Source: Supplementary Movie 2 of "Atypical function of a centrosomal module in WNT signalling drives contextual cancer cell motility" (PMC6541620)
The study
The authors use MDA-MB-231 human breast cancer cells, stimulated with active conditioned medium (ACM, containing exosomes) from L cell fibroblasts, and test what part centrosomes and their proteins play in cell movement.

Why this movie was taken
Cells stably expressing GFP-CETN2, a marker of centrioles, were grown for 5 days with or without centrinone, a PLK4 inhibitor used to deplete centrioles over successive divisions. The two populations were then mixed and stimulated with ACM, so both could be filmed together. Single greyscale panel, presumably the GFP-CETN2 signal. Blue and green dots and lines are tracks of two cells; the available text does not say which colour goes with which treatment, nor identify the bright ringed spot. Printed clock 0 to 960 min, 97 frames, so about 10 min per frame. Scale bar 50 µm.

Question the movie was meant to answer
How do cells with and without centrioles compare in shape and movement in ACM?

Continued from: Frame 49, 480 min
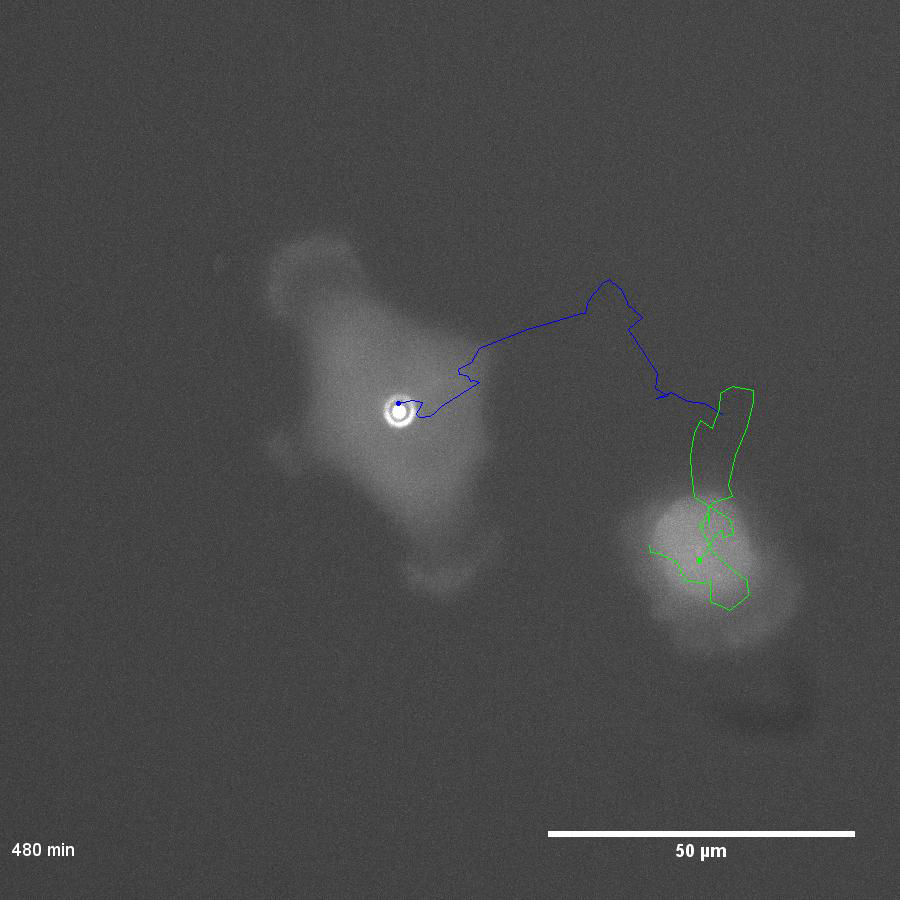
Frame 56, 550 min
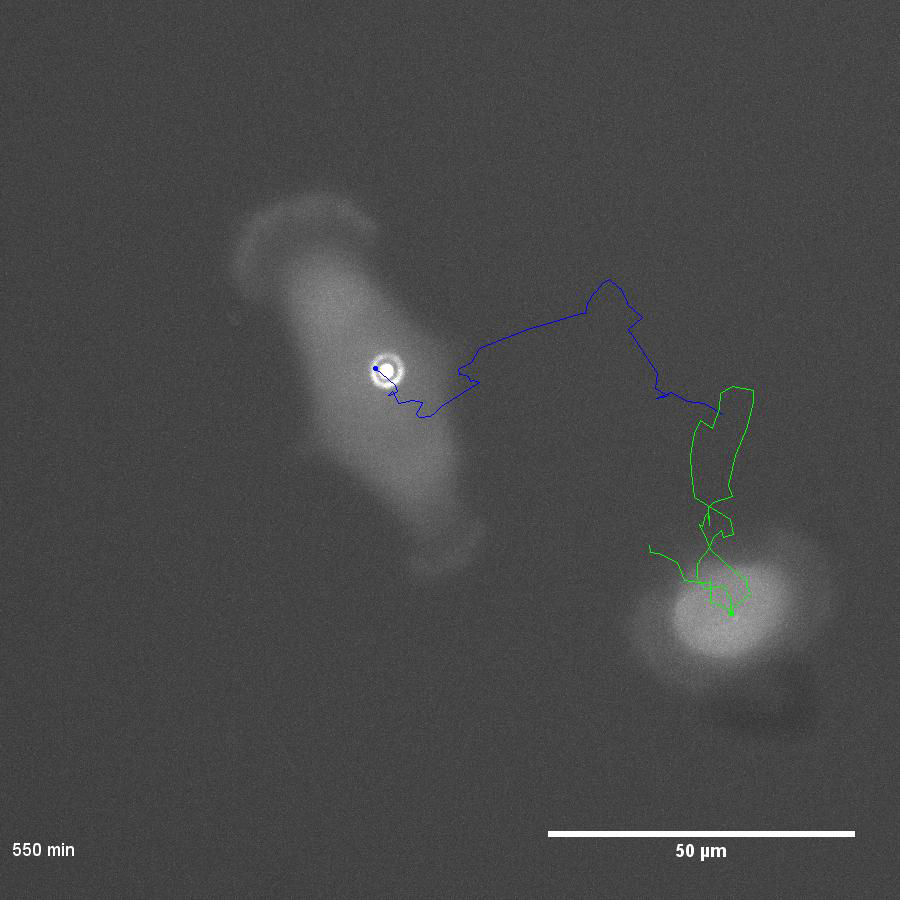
The ringed-spot cell's tug-of-war now tips toward the front farther from its neighbour. That front advances about 7 µm and spreads into a wide, rim-edged fan. The opposing lamella fades by 500 min, then returns only weakly and intermittently, ending about 4 µm behind its old edge. Because that end yields slowly and does not snap free, the cell stays roughly 65 µm long. Its diamond-shaped body narrows to a spindle as the side corners withdraw, probably through sustained end-to-end tension with lateral contraction. The track turns toward the winning front, gaining about 7 µm.

The neighbour repeats its recoil cycle. Its single fan splits into two flanking lobes by about 520 min, and the body moves between them. Its rear then pulls in about 9 µm between 530 and 540 min, leaving a compact, brighter oval about 11 µm farther on. The lobes persist during recoil, so rear release does not require collapse of the fronts. From 520 to 540 min a pinpoint of GFP-CETN2, at times apparently two, sits about 2 µm from the middle of the body and travels with it. A centriole pair would behave this way, so this cell probably still has centrioles.

The spot hops about 6 µm sideways at 490 min and is largely back by 500 min, again independently of the body.

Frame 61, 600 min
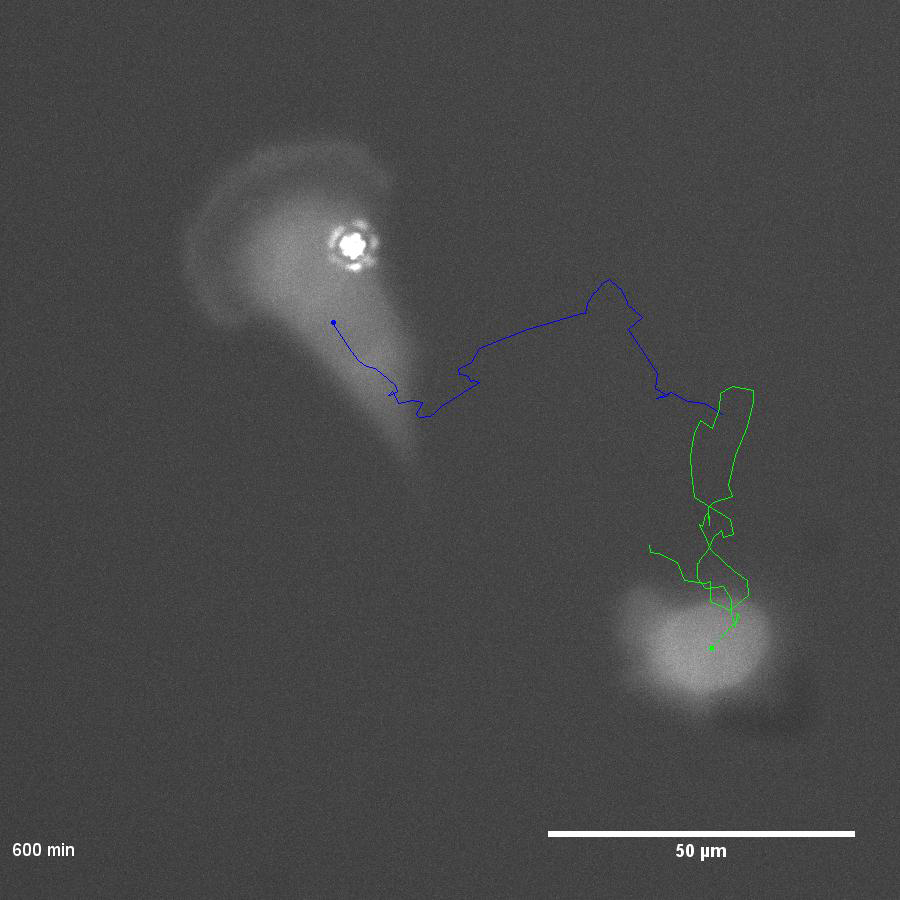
The ringed-spot cell resolves its tug-of-war into a clear front-rear polarity. Its leading fan advances about 8 µm and widens round one flank, while the weak rear lamella disappears by 570 min and that end draws in by roughly 15 µm. Retraction is gradual rather than a snap, so rear adhesions probably yield progressively under myosin contraction. The body gathers behind the fan, turning the spindle into a teardrop, and its track gains about 10 µm.

The neighbour chooses the other way between its flanking lobes. The far lobe fades by 570 min as the body shifts into that side, but cytoplasm then thickens the opposite lobe, leaving a bright disc, probably the thick region round the nucleus, behind. By 600 min that disc has followed by about 9 µm and the cell is compact again; no division is visible.

The spot hops sideways at 560 min, then moves forward past mid-body. From 570 to 590 min it rides at the very edge of the cell body, overhanging it, which suits a particle or aggregate near the cell surface better than a centrosome beside the nucleus. The track does not echo that hop, weakening the suspected tracking bias.

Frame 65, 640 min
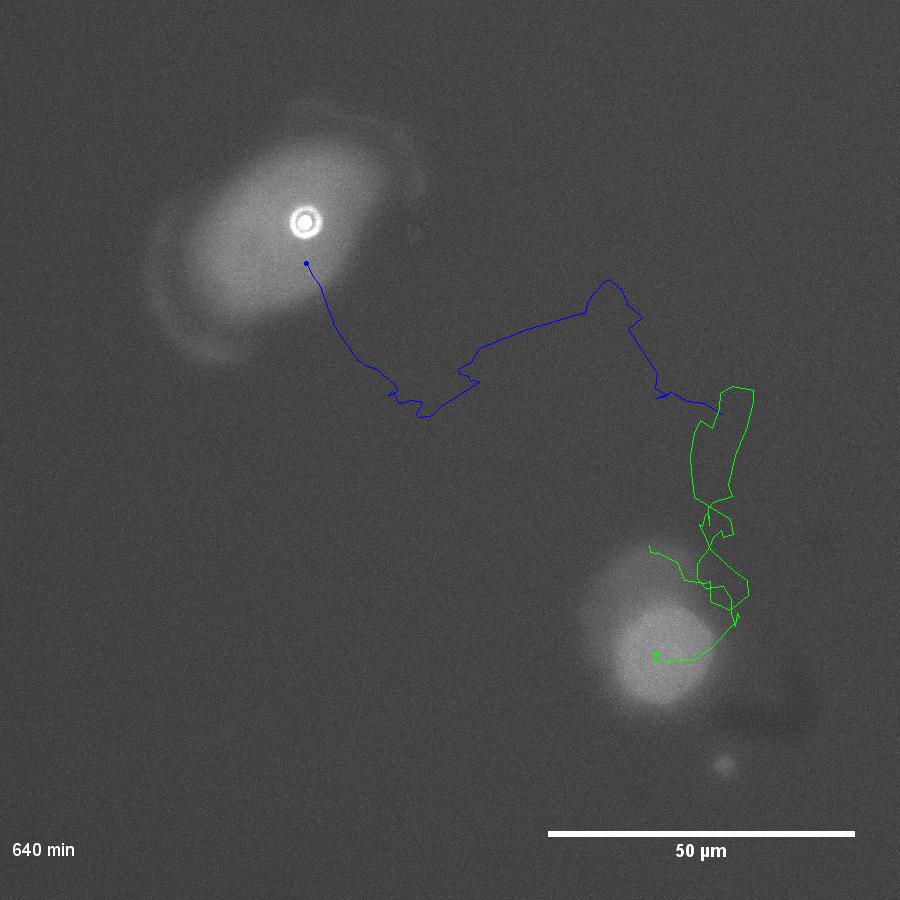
The ringed-spot cell finishes its crawling step by freeing its rear, but its single front divides as it does so. Until 620 min the tail thins with its tip nearly fixed while the fan advances about 6 µm, so rear adhesions are probably resisting the pull. Between 630 and 640 min the tail and tapered rear vanish into the body, a fast recoil unlike the earlier gradual retraction. The fan is already indented by 610 min; it ends as two lamellae capping a brighter oval about 35 µm long, lying across its path. Traction may now be split sideways, making the clear polarity short-lived. The track still gains about 11 µm.

The neighbour turns back: cytoplasm spreads as a broad lobe on the side facing the other cell, and its bright 16 µm disc, little changed in size, shifts about 7 µm sideways. The GFP-CETN2 pinpoint reappears at 610, 620 and 640 min, within about 2 µm of the disc's middle, and moves with it. A point that keeps this central place is probably a centriole.

The spot moves about 5 µm inward during the recoil; its central position does not make it a centrosome.

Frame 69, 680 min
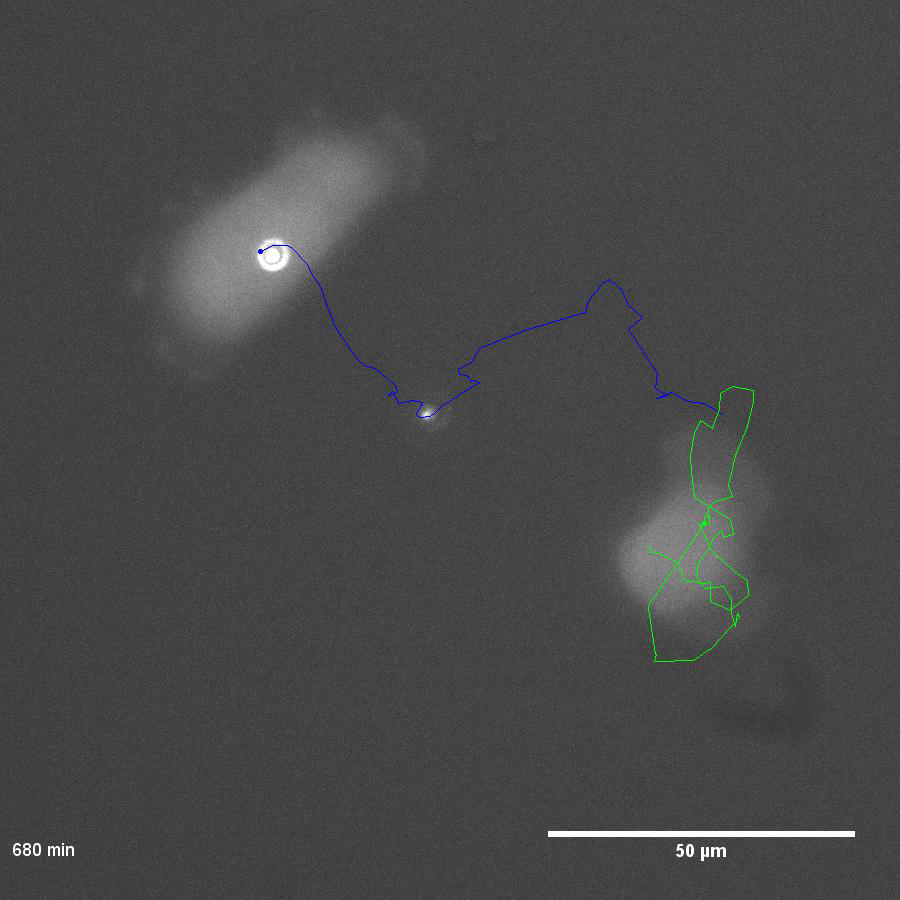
The neighbour changes front and then migrates, while the ringed-spot cell is stretched between its two lamellae. By 660 min the neighbour's lobe facing the other cell has gone and cytoplasm is spreading along its own earlier path. The bright disc follows by about 16 µm, mostly after 650 min, dimming and losing its sharp edge on the leading side while the trailing side stays rounded. Traction at the new front is probably flattening the cell from front to back, so the disc is as much a rounded cell body as a nucleus. The track's final 16 µm jump overstates the body's motion.

The ringed-spot cell lengthens and narrows, its body going from about 35 to 41 µm, but it barely shifts, supporting sideways-split traction. Its smooth lamellar rims break into small, irregular fringes as the body spreads into them.

The spot drifts about 7 µm to the margin. Bright particles outside the cells make debris more plausible. In the neighbour, the GFP-CETN2 pinpoint is at its clearest at 650 min and fainter at 660, again close to the middle of the disc. Because it recurs in the same place, this cell probably has centrioles and is either untreated or incompletely depleted. No such point shows in the ringed-spot cell, but glare or focus could hide one.

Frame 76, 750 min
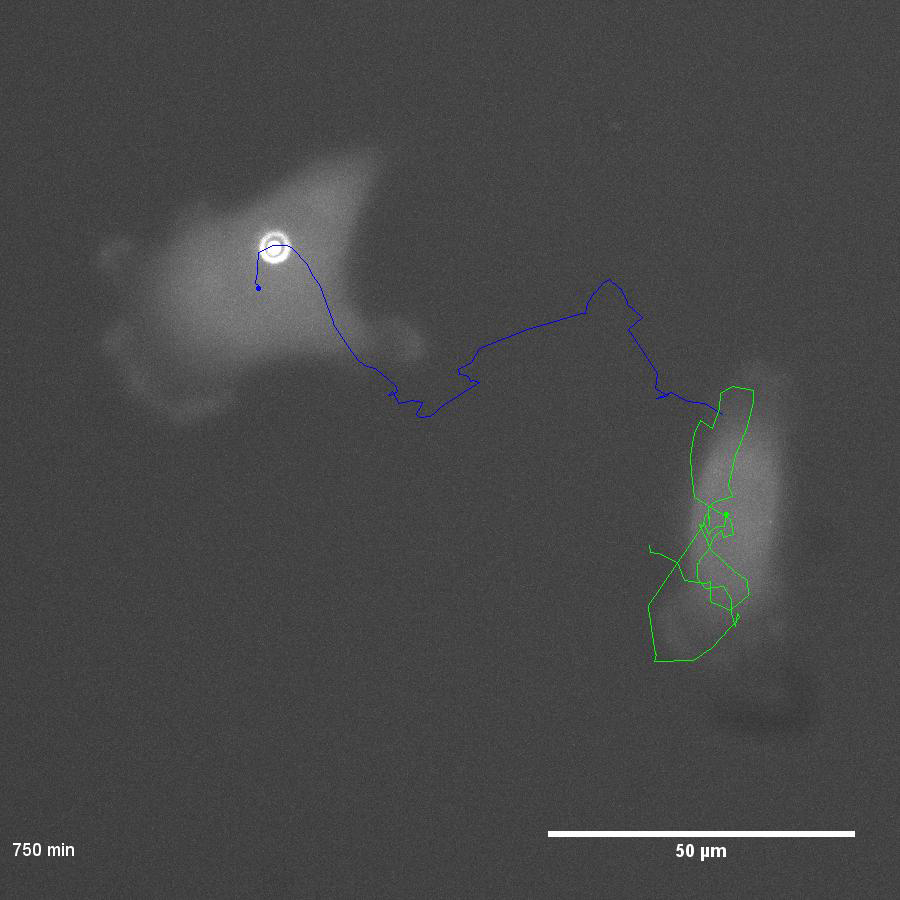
The ringed-spot cell tips the tug-of-war between its two lamellae. One lamella regains a curved rim, advances roughly 10 µm and draws the body after it. The opposite lamella keeps its rim until 730 min, then vanishes by 740 min, leaving a pointed end that probably still adheres. Meanwhile, a small flank protrusion seen from 700 min grows into a third lobe toward the neighbour. The cell becomes triangular, with concave edges between its extensions, as expected when a contractile cortex is held at separate adhesions. Polarity is therefore only partly restored, and the track gains about 6 µm.

The neighbour remains rounded on one side until about 710 min, then flattens. By 750 min its body is a spindle, about 32 by 14 µm, with faint lamellae at both ends. The body shifts about 10 µm, but the track gains only about 4 µm. A GFP-CETN2 pinpoint shows again at 750 min, now about 6 µm to one side of the body's middle.

The spot lags behind the advancing body and hops about 4 µm toward the pointed end by 740 min, so it still does not mark a stable centrosome.

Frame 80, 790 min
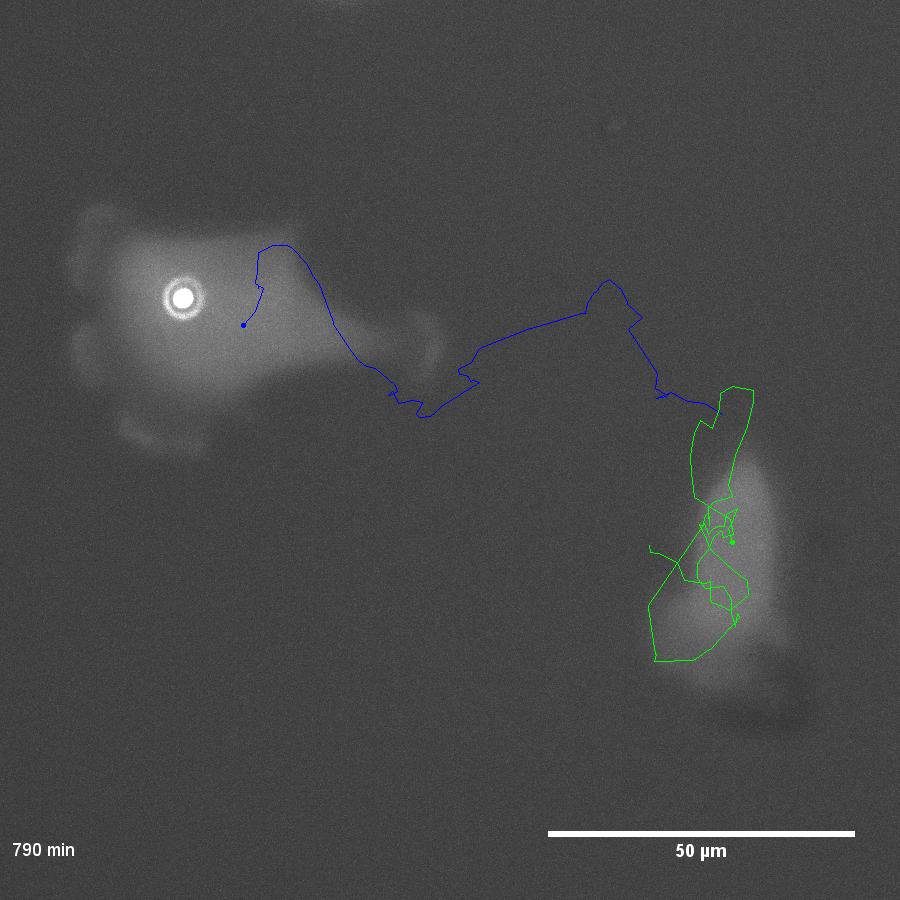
The ringed-spot cell releases the pointed end that had been anchoring it. That end withdraws by about 18 µm, fastest between 760 and 770 min, then stops as a blunt corner, suggesting that its adhesions yield in stages under contraction. The body shifts forward by about 10 µm, but the leading lamella breaks into three small rimmed lobes. The lobe toward the neighbour also gains a curved rim and advances by about 3 µm on a narrow neck. This cell has therefore traded one anchored corner for pull from opposing fronts, and its track gains only about 6 µm.

The neighbour settles its two-ended stretch later. Its end nearer the ringed-spot cell loses its lamella and pulls in by roughly 10 µm, mostly after 780 min, while the far end thickens and spreads a broader lamella. Rear release behind a winning front fits.

The spot moves about 17 µm forward, fastest during the corner's fastest retraction. Contraction-driven flow could carry it, so this shared timing does not make it a centrosome.

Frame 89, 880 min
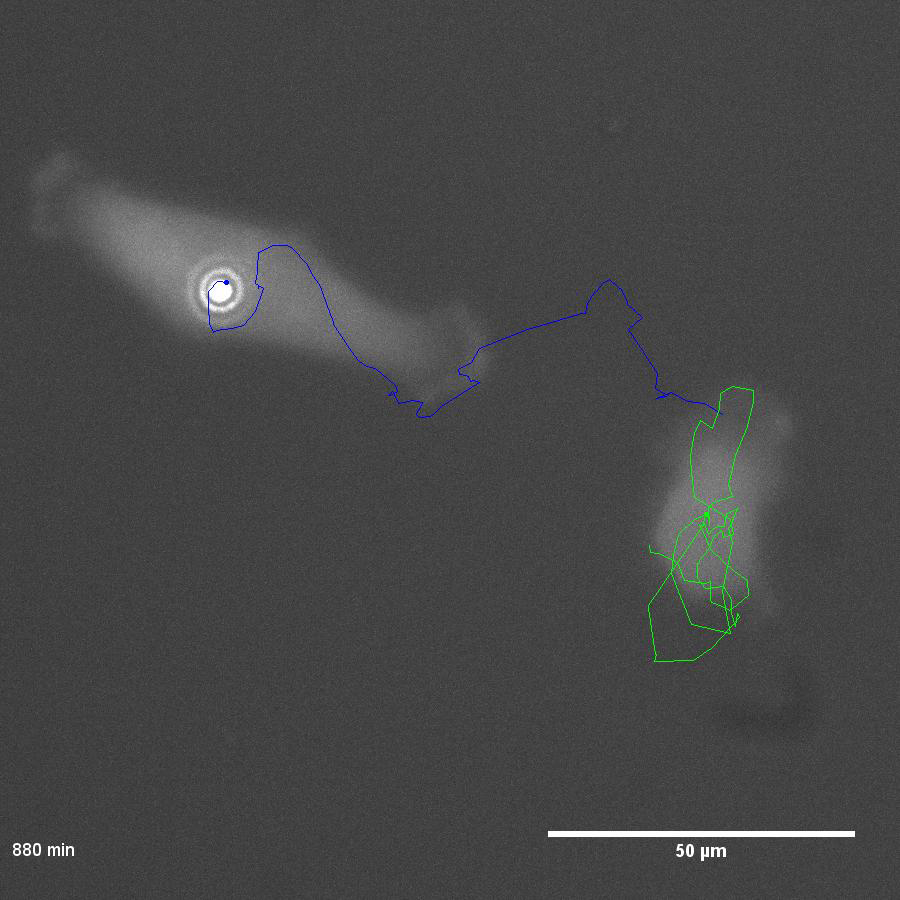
The ringed-spot cell enters its longest tug-of-war so far, and opposing fronts stretch it without carrying it far. Two of its three lobes away from the neighbour disappear by 820 min. The surviving lamella and the one toward the neighbour keep their rims and both advance, by roughly 10 µm each, lengthening the cell from about 60 to 80 µm. Its side corners withdraw and the broad body becomes a spindle, probably because traction at both ends combines with lateral contraction. Its track loops back, gaining only about 7 µm net.

The neighbour snaps its trailing end in by about 15 µm by 800 min and rounds into a bright disc. The far front I took as winning does not last: after 820 min the cell reverses, spreading lamella along its earlier path. Its body follows about 20 µm and flattens by 880 min, so the long track loop nets only about 6 µm.

The spot drifts about 6 µm toward mid-length, still without proving centrosomal identity.

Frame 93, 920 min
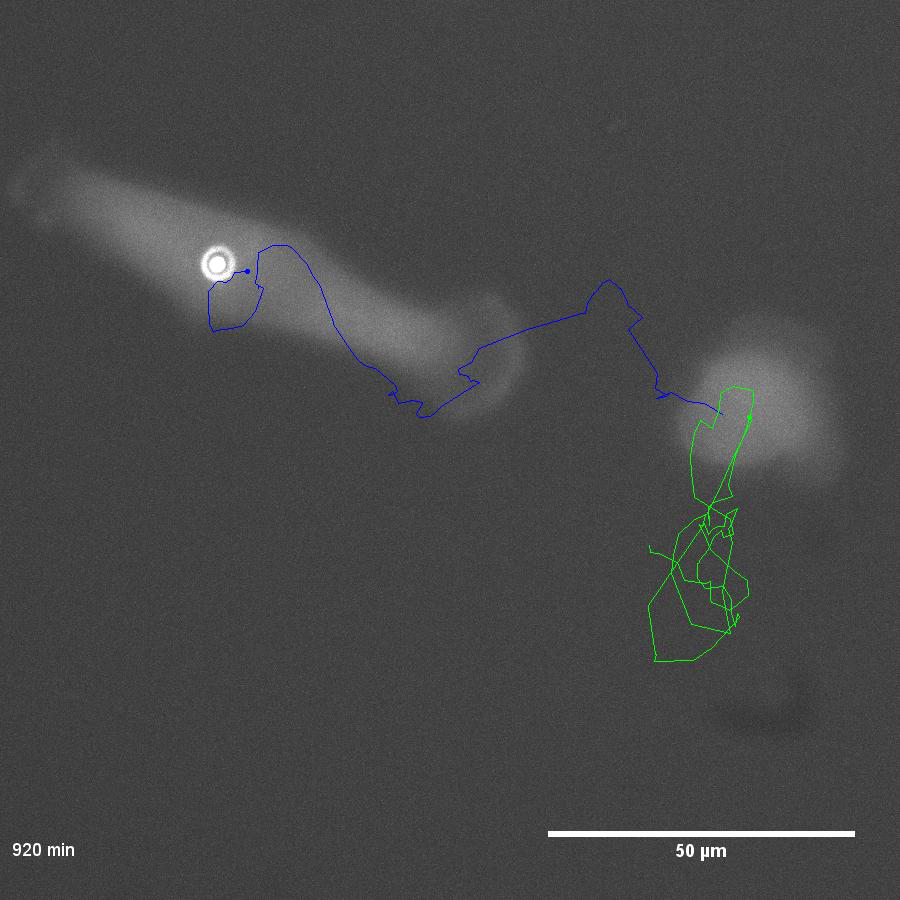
The neighbour now turns its reversal into real travel, while the ringed-spot cell stays locked between two fronts. The neighbour's rear snaps in by about 11 µm by 890 min, then follows at roughly 4 µm per frame as its lamella advances about 12 µm. This suggests adhesion release under tension followed by coordinated front-rear movement. The body shifts about 19 µm along a path it has used before. By 920 min the front has stopped while the rear keeps closing, leaving a rounded disc with a fringe of lamella and a new flank lobe. That probably means another loss of polarity; no division is visible.

The ringed-spot cell lengthens from about 80 to 85 µm. Its lamella toward the neighbour gains about 6 µm and broadens into a curved rim, while the opposite one gains about 4 µm. With both ends pulling, its track moves only about 4 µm.

The spot hops about 5 µm away from the neighbour by 890 min and partly returns. Its shrinking rings suggest it also shifted focus.

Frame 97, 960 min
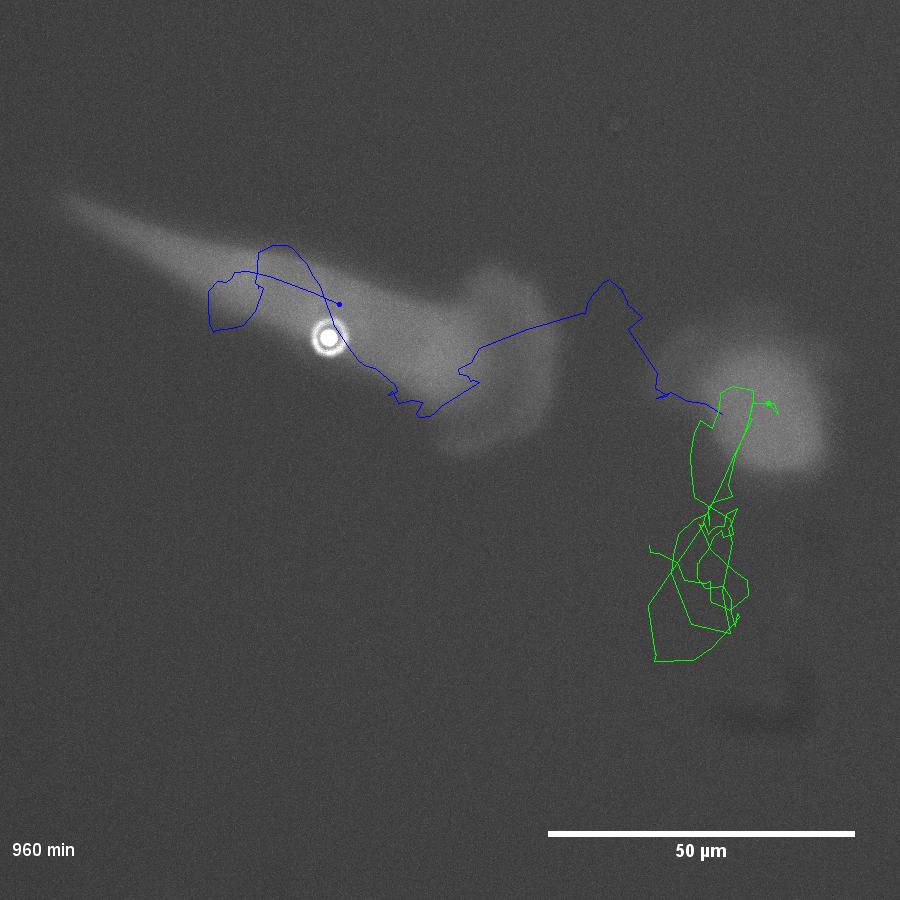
The ringed-spot cell finally breaks its long tug-of-war, and the front toward the neighbour wins. The opposite lamella fades by 950 min, leaving a pointed tail that withdraws only about 5 µm, so that end probably still adheres. Cytoplasm shifts forward, narrowing the rear half, while the winning fan widens from about 20 to 30 µm and its rim gains about 5 µm. The track moves about 16 µm, mostly after 940 min, reversing the cell's earlier direction.

The neighbour stays compact as its flank lobe shrinks, then spreads a lamella toward the other cell by 950 min. Its track moves only about 5 µm.

The spot moves about 22 µm forward in two hops, the larger as the rear lamella disappears, consistent with carriage by cytoplasmic flow.

Over 960 min, the ringed-spot cell elongates more and ends about 65 µm from its start. The neighbour repeatedly rounds and retraces its path, netting about 30 µm. The neighbour's recurring central pinpoints earlier in the movie make it the likelier cell with centrioles. None was seen in the ringed-spot cell, which fits depletion by centrinone but does not prove it.

